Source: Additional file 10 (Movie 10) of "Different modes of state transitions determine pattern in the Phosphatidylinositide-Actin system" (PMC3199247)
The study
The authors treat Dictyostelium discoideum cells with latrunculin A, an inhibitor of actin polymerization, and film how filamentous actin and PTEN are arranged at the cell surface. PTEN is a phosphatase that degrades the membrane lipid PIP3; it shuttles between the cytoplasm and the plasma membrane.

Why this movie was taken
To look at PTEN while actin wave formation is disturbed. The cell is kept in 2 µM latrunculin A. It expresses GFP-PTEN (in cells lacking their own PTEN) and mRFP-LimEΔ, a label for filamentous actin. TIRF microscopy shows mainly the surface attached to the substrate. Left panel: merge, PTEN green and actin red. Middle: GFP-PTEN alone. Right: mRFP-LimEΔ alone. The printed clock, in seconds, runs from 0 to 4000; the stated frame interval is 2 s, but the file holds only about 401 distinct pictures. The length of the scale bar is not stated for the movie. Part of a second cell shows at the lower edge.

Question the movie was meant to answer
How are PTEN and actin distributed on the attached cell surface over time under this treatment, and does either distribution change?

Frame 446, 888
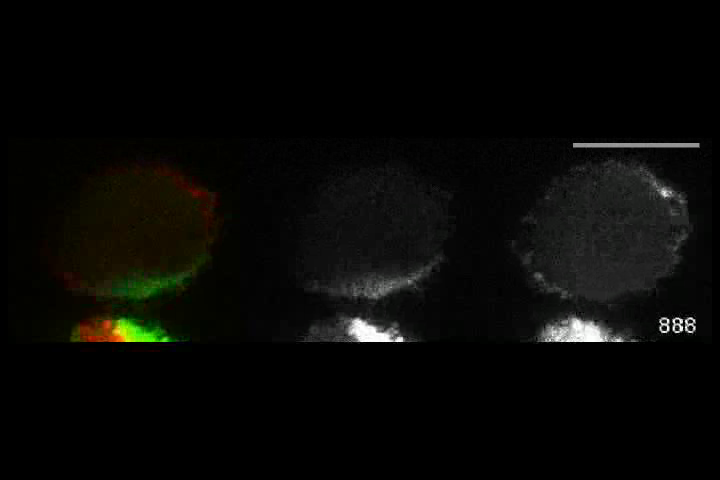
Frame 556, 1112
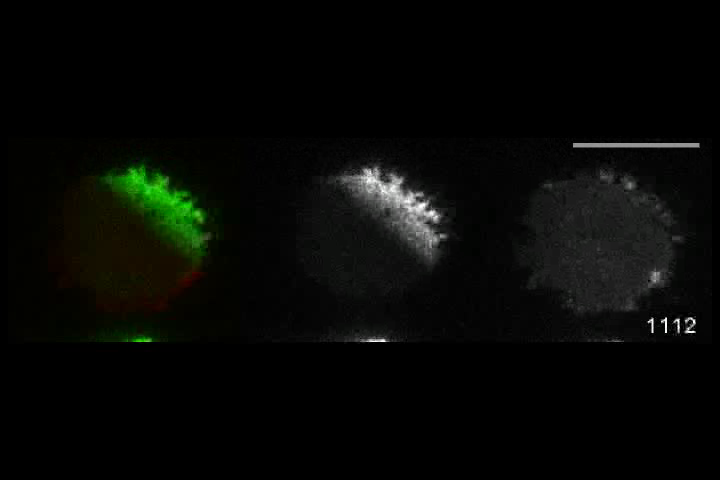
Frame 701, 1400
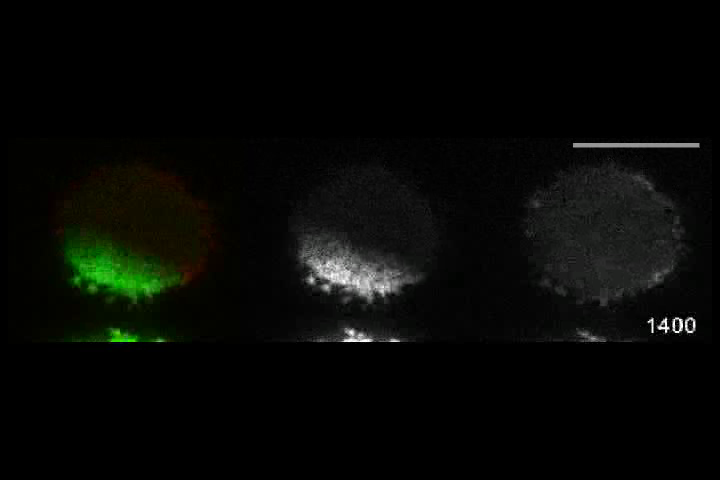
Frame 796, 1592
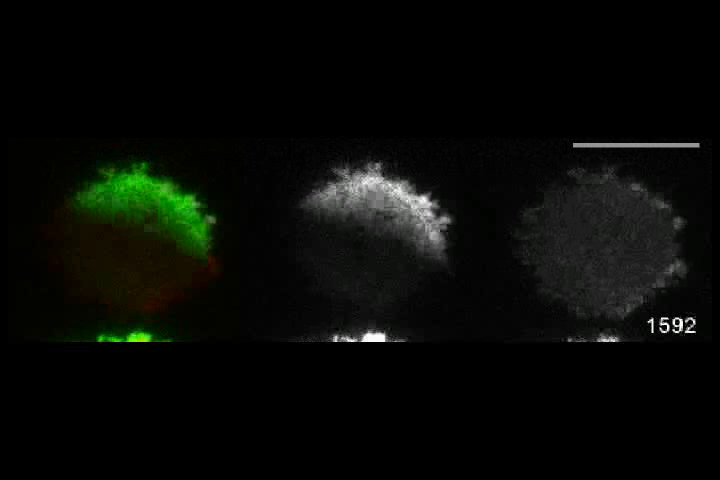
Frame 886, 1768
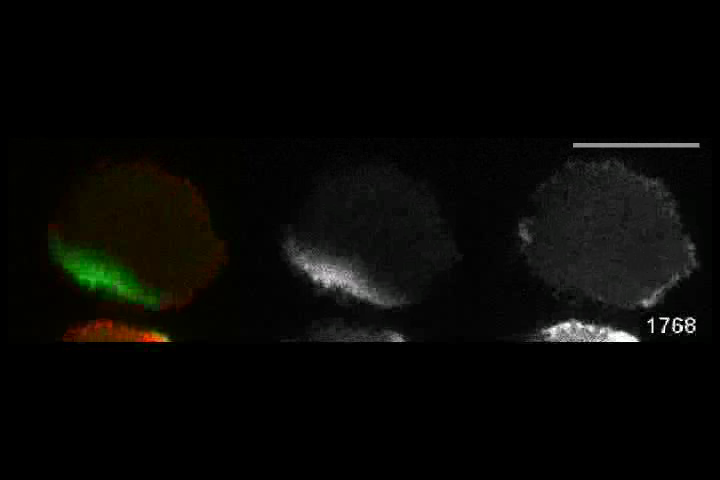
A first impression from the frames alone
Spontaneous switch from one-way rotation to side-to-side alternation, preceded by near-emptying of the surface. Seen: PTEN circles the margin with a period near 330 s. It thins almost to nothing near 864 and again near 1056 s, then grows at both ends of its crescent (1144-1256 s), empties, and reappears opposite (1368-1400 s). No change of conditions is stated. Inference: one excitable system has two modes, and the rotating wave probably lost its single direction when a new domain grew both ways. The two weak passages look like precursors of the switch.

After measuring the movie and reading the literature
Circling PTEN patch switches to swapping sides
In one drug-treated amoeba, a patch of the enzyme PTEN that circled the attached cell edge faded to a thin moving rim, then stopped circling and appeared on opposite sides in turn; the authors already plot this switch, and whether the fading foretells it cannot be judged from one event.

What cannot be tested comes first: the free surface was not filmed, only one cell shows the switch, and nothing was perturbed. Cause, mechanism and the predictive value of the weak passages therefore stay open.

In this latrunculin-treated Dictyostelium cell, PTEN circles the attached margin clockwise from 0 to about 830 s (directional index -0.91, period 324-328 s). Later it appears as separate islands, and 10 of 12 successive births lie at least 135 degrees apart. The first reader's switch is real, once in one cell.

The two weak passages differ. I first took 864 s as the end of rotation; rechecking showed otherwise. A thin PTEN rim stays visible and slides clockwise through the dip into the next island. At 7 or 10 grey levels above the floor this is the only one of 14 minima that stays connected, though at 15 it breaks too. At 1056 s, by contrast, a new band rises near 80 degrees while the old remnant is still at 211. That is the break. So one dip comes before the switch and one is the switch. The crescent also shortens beforehand, from about 175 to 82 degrees between 720 and 864 s. Against a special role, all 12 later minima are near-empty too, and earlier shortenings (near 144 and 430 s) recovered.

Two-ended growth follows the break. But the edges move in opposite directions in 13 of 13 islands, including, weakly, the 864 s island that was still travelling, so it does not by itself mark or cause the switch.

Focus loss and detachment do not explain the dips: mRFP and cell area hold. A rigid patch on a tilted orbit gives at most one emptying per turn in 24 of 24 geometries, while this cell shows two for each return to the same side. A deforming or double patch remains possible, and the faint rim at 864 s shows that travel can continue almost unseen.

The period is only roughly kept. Fixed sites recur at a median of 328 s before and 368 s after, but the cycle measured between minima is 488 s around the switch and reaches 632 s late.

The source paper reports the switch. Figure 7 is titled for it, with an arrowhead near 870 s and a divider near 1050-1100 s; the text says it occurs without external change and may occur in one step. Figure 4 and Movie 4 show alternation in another cell. The thin circling rim and the shortening are the only details I did not find there. They rest on one event.

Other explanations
1. One-way travel continues on unseen membrane (about 15%). For: at 864 s PTEN does travel on as a thin rim, so a weak contact-surface signal can hide continuing rotation; Fig 6 shows PTEN continuous with the free surface in other cells; 9 of 13 islands drift clockwise, though sign test p = 0.27, Wilcoxon 0.04, or 0.08 without the first island. Against: in 24 of 24 rigid-patch geometries the base empties at most once per turn, whereas here two emptyings occur per return to the same side. The model leaves out deforming or double patches.
2. Gradual change in conditions, such as drug action, bleaching or adhesion (about 20% as a contributor). For: cycle lengthens and mRFP declines later. Not testable here.
3. Focus loss or detachment (under 2%). mRFP steady or higher, area about unchanged.
4. Neighbouring cell (about 5%). It touches early; r = 0.12 after 870 s, but only its edge is visible.
5. Splice or display change (under 1%): black frame only at 2000 s.

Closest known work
Nearest: PMC3199247 (source, opened), same cell and same switch, plotted. Left as new: only the thin rim still circling at 864 s and the arc shortening before it, in 1 event.
PMC11079865 (opened, passages): simulated PIP3 waves on Dictyostelium-shaped membranes; topology and contact line select rotation direction, and secondary domains break directionality. No rotation-to-alternation recording in the passages read.
PMC8479871 (opened, passages): actin-inhibited cells; a spontaneous clockwise-to-anticlockwise change around a pinning site; it cites Helenius 2018 for dorso-ventral switching. Different pattern.
PMC9177070 (opened, passages): Min waves change between standing and travelling modes, both ways. Same kind of change, different molecules.
PMC6035296 (Helenius 2018) and PMC2901443 (identifier recalled for Arai 2010): tried, not available, not read.

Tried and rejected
My first reading, that rotation ended at 864 s: withdrawn after a threshold test and brightened frames. Rigid tilted rotation: 24 of 24 geometries fail to give two emptyings per turn. Focus loss or detachment: no mRFP fall. Synchrony with second cell: r = 0.12. Lasting handedness: 9 of 13, p = 0.27. Movie 11 as a repeat: too short.

